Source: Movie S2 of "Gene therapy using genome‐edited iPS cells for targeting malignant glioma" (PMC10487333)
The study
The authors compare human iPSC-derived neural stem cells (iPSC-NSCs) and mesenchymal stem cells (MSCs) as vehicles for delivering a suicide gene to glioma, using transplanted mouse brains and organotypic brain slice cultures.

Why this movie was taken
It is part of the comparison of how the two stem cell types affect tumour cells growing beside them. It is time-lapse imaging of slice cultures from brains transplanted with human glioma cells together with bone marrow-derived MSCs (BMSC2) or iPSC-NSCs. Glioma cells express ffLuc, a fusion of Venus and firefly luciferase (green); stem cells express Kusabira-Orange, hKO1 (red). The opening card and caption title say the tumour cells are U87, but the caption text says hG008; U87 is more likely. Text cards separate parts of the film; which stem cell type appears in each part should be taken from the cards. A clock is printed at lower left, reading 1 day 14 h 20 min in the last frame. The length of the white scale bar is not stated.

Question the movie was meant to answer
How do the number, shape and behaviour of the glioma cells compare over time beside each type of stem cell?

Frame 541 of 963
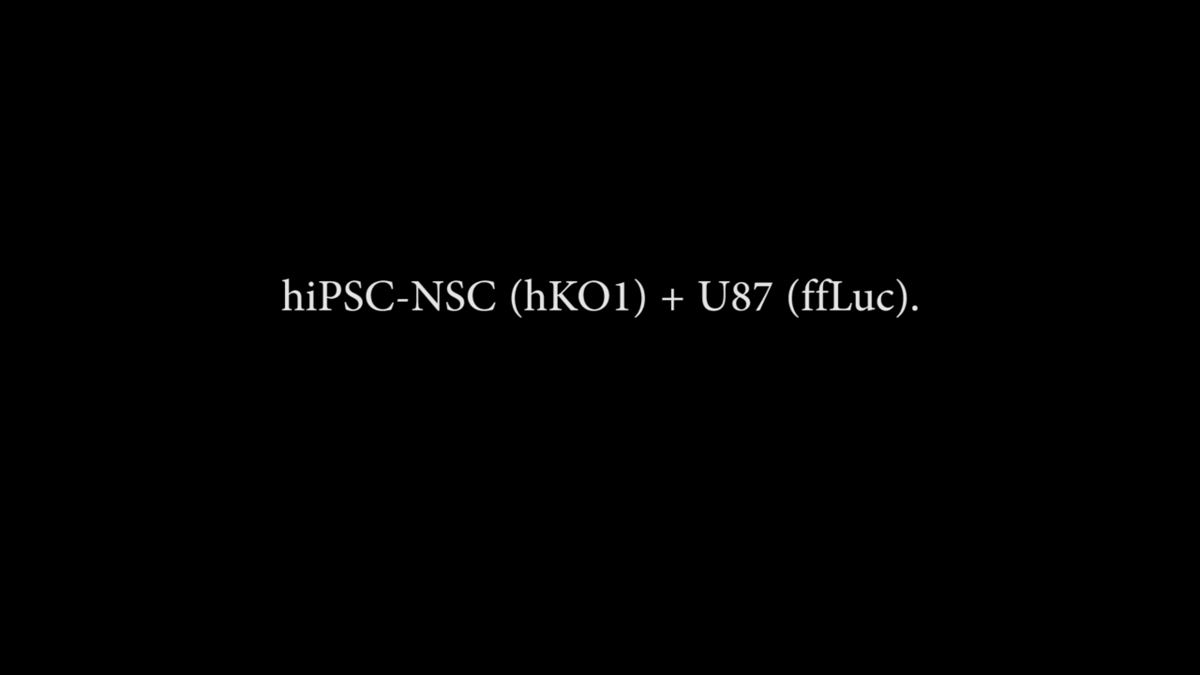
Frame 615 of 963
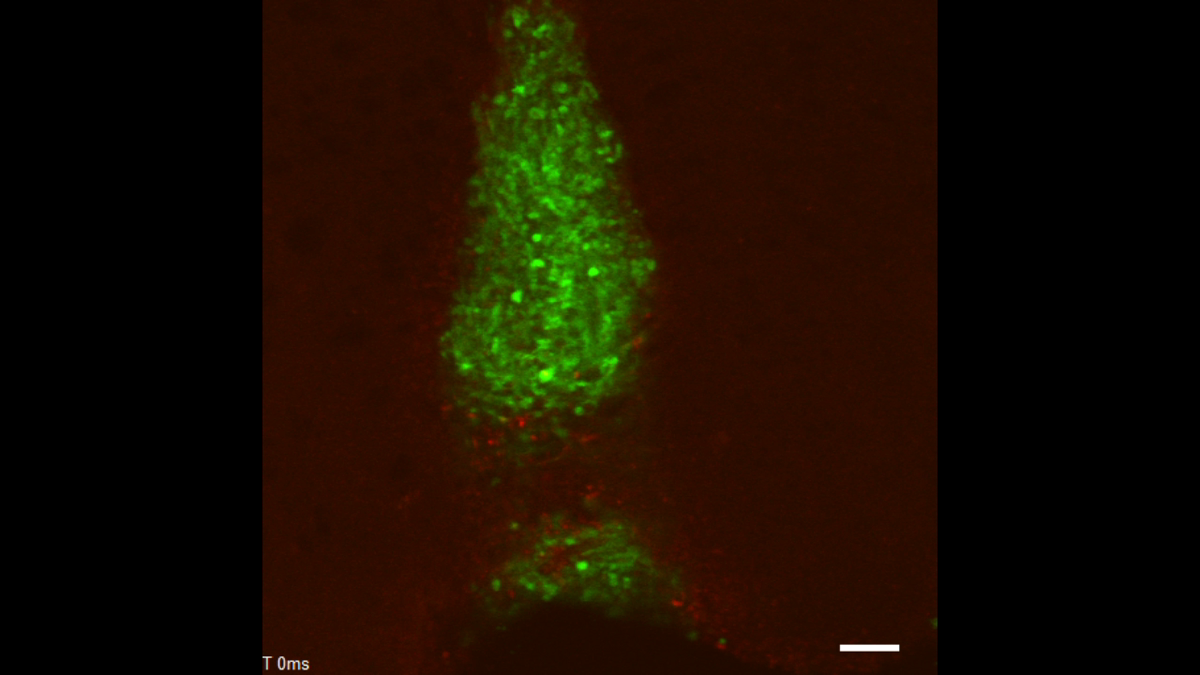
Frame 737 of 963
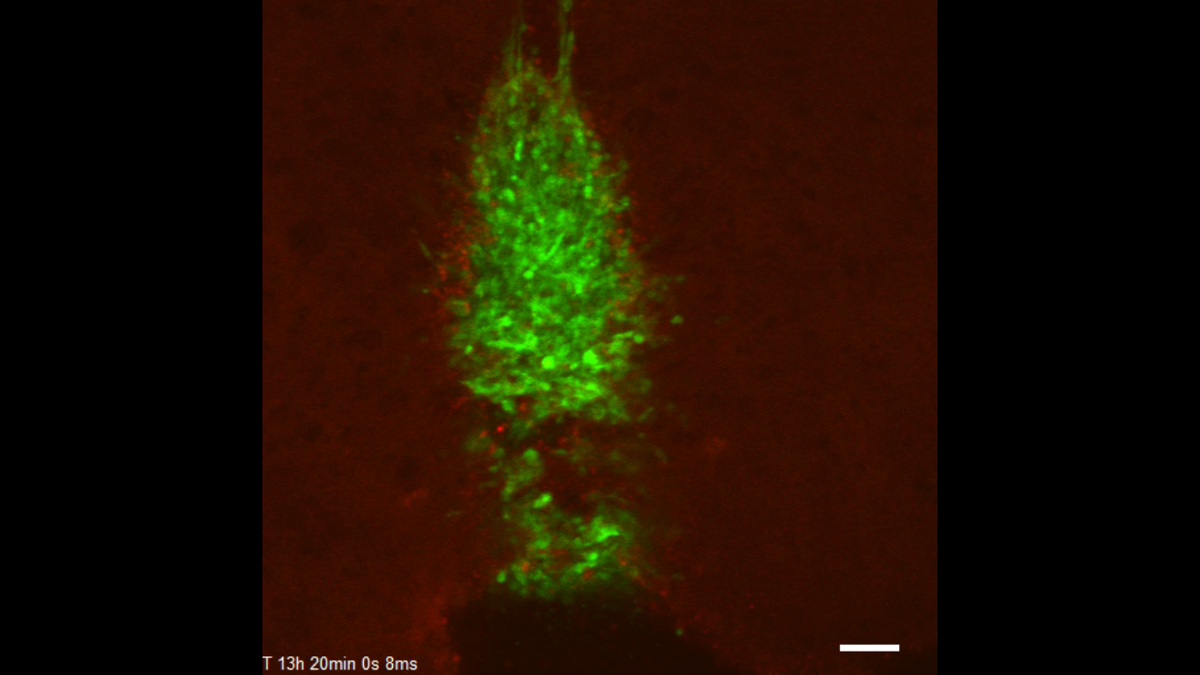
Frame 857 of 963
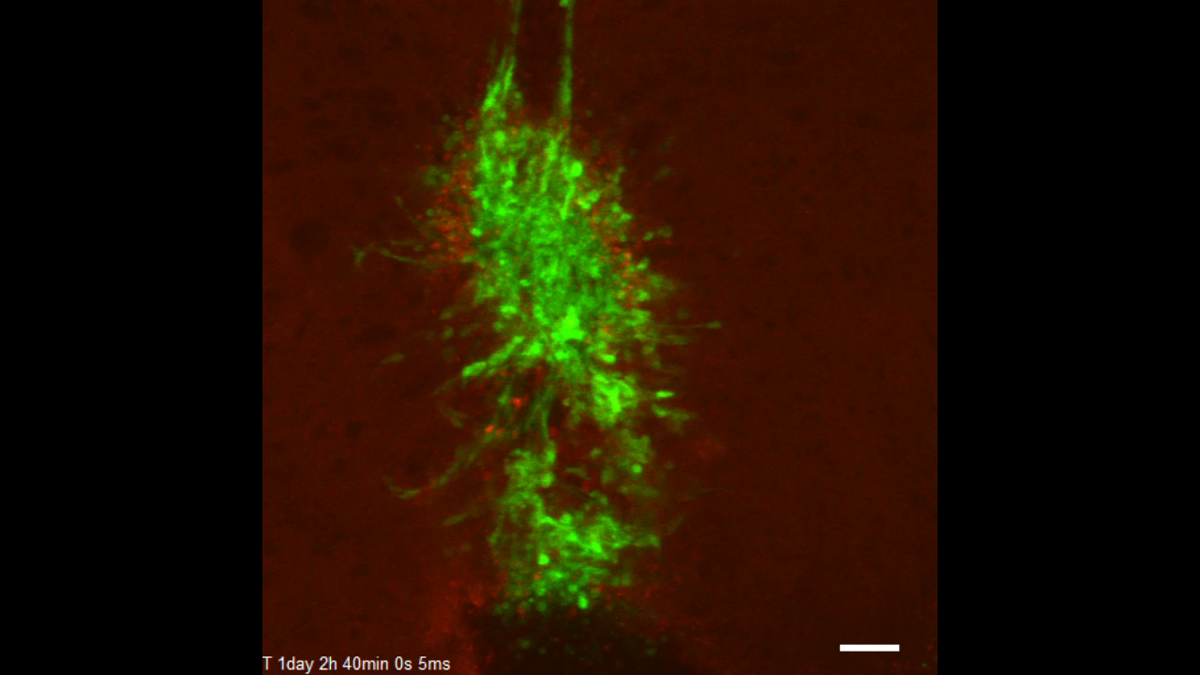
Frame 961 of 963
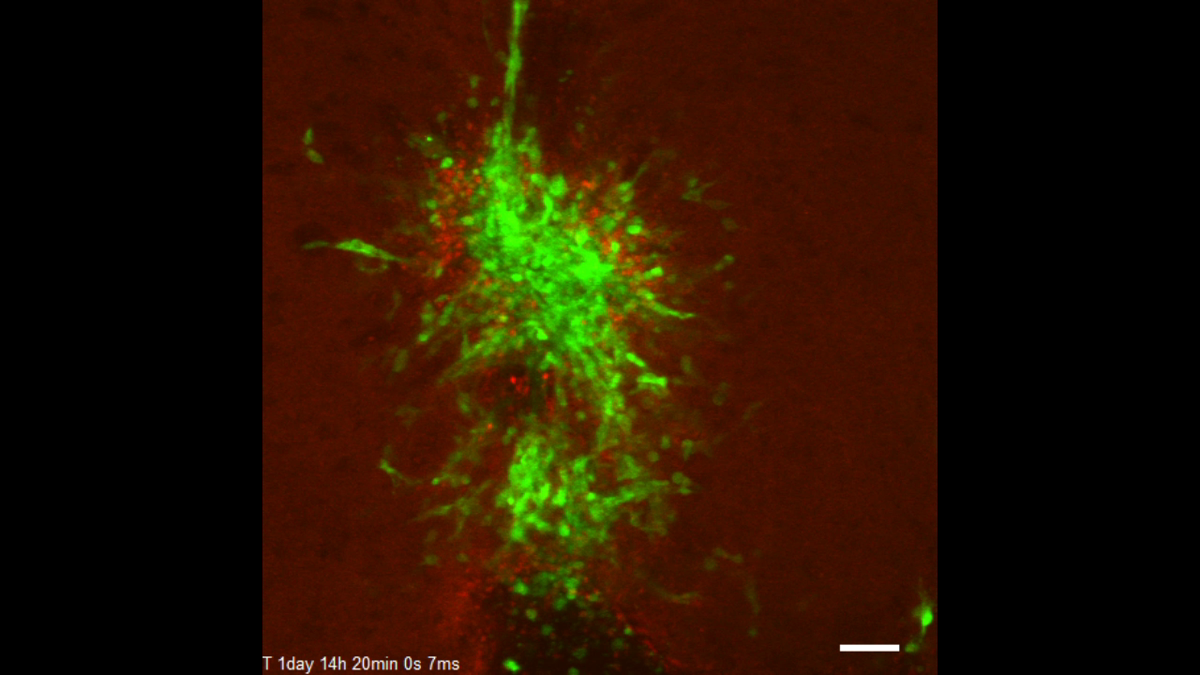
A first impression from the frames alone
HKO1 spots thin out inside the column and build a lasting rim on both flanks. Seen: small hKO1 spots are visible through the column at about 5-8 h, then become fewer inside while a rim gathers on both flanks by 17 h and is still there, brighter, at the end. Known: mixed cell populations can sort by differences in adhesion and cortical tension. Inference: glioma contraction may squeeze out or exclude the stem cells, or the NSCs may leave. For a suicide-gene carrier this would put the therapy at the border rather than in the core. Alternatives are masking by brighter ffLuc, focus change, or hKO1 debris taken up by host microglia.

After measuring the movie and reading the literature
Red stem-cell spots build up along tumour flanks
In one brain slice, red spots marking transplanted neural stem cells became fewer inside the glioma by 14-18 h and kept building up along its sides to 38 h, but whether the inner loss lasts depends on where the tumour edge is drawn, and how the rim forms is unknown.

What cannot be shown comes first. The reader suggested that the glioma squeezes stem cells out, or that they leave. That needs cells followed from core to rim, depth, and markers. There are no depth stacks or markers. Tracking found no exodus: of 42 tracks starting deep inside, none reached the rim, and of 75 ending at the rim none began deep inside. But it is a weak test: only about 1 of 25 artificial spots moving at 2 px/h, and 7 at 3 px/h, were caught crossing. A weak outward drift (0.41±0.21 px/h at one threshold, 0.13±0.29 at another) leaves slow movement possible.

What is seen, in one slice: spots become visible over the first five hours, then thin inside. With three ways of drawing the edge, core spots fall between 5-8 h and 14-18 h (14.8 to 8.5, 17.4 to 13.0, 14.8 to 10.0), while rim spots rise (28 to 39, 27 to 34, 29 to 36) and go on rising to 64, 49 and 49. The late state is less certain. If the edge follows the brightening tumour, the deep interior stays depleted; if the green threshold is fixed at 50, the core refills to 27 spots, and the right flank falls back while the left keeps growing. A lasting rim on both flanks is therefore supported by the brightness-following edge and one higher fixed threshold, not by the wider outline.

Artefacts were tested. Tissue red drifts and was divided out. Equal artificial spots are recovered alike in core and rim, and real spots stay equally sharp, so simple masking and defocus are unlikely. Burial under thickening glioma remains open.

Retreat of the tumour is a poor explanation for the early rim: at 14-18 h, 17 of 108 outside spots lie on former tumour ground and none well inside it. My preferred account, at about 40%, is loss from the imaged plane inside plus local build-up at the edge. This is inference.

Other material gives no replicate. The MSC arm loses interior red too, and border red. Movie S1 ends with fewer red spots at its green centre, but with wide dispersal and another line; Movie S3 shows no clear rim.

All four main figures were opened and none shows this slice. Legends mention stem cells around hG008 invasion sites, and the text in hG008 cores; supplement images could not be opened. The nearest paper describes neural stem cells encircling single glioma cells in gel. What is left as new is a modest time course in one slice. Any claim that therapy sits at the border rather than the core is untested here.

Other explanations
(a) NSCs actively leave or are sorted out, about 25%. For: core falls while rim rises in the same hours; drift at the lower threshold is weakly outward (0.41±0.21 px/h); red and green flow outward at 24-30 h; the paper's Eph/ephrin repulsion between NSCs. Against: 0 of 42 and 0 of 75 tracks connect core and rim, with weak power; core refills late with the fixed edge.
(b) Glioma contraction squeezes them out or leaves them behind, about 8%. For: the tip retreats from y 45 to 136 px and area falls 49,300 to 36,700 px. Against: at 14-18 h 0 of 108 outside spots lie on ground >15 px inside the 2 h tumour; at 34-39 h 18 of 218.
(c) Glioma overgrowth or thickening hides deeper red, about 17%. For: core mean red falls below tissue; the brightest green zone is the depleted one; the MSC arm also loses interior red. Against: no blur and equal recovery of injected spots; does not explain rim gain. Injection into finished frames cannot test optical burial.
(d) Host phagocytes carrying hKO1, about 5%, untested.
(e) Edge definition or display alone, about 5%: edge choice explains part of the late core loss but not the rim gain or the 14-18 h thinning.

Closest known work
Nearest opened: PMC3519902 (passages): HB1.F3 human NSCs contact and encircle single glioma cells in hydrogel, never the reverse. Same: NSCs take the outer position. Differs: single cells, no tissue, no loss from a core. Source paper PMC10487333 (opened): NSCs concentrate around hG008 invasion sites, end-point images, another line, and also NSCs in the hG008 core. PMC6389659 (passages): maps NSC clusters around tumour centres after intraventricular delivery. PMC2746284 (passages): NSC homing by iron label. PMC2474582 (passages): slice platform, no rim found. PMC5652754, PMC4740908: search entries only. Left as new: a measured time course of core thinning and flank build-up in one U87 slice.

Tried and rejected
Rejected as sole cause: display brightening, defocus, green masking of equal-strength spots and boundary retreat. Withdrawn from my first draft: that interior loss clearly lasts to the end, and that the tracking would have seen an exodus; new tests do not support either. Raw low-threshold counts were noise; optical flow before 24 h was inconsistent.
MSC arm: core spots 86 to 1, border 56 to 6; injected spots recovered 0.90-1.00, so detection does not explain it, but fixed-threshold counts cannot separate bleaching or rescaling from cell loss.
Could not be run: depth stacks, nuclear, death or Iba1 staining, a second U87 slice, a glioma-free control movie.

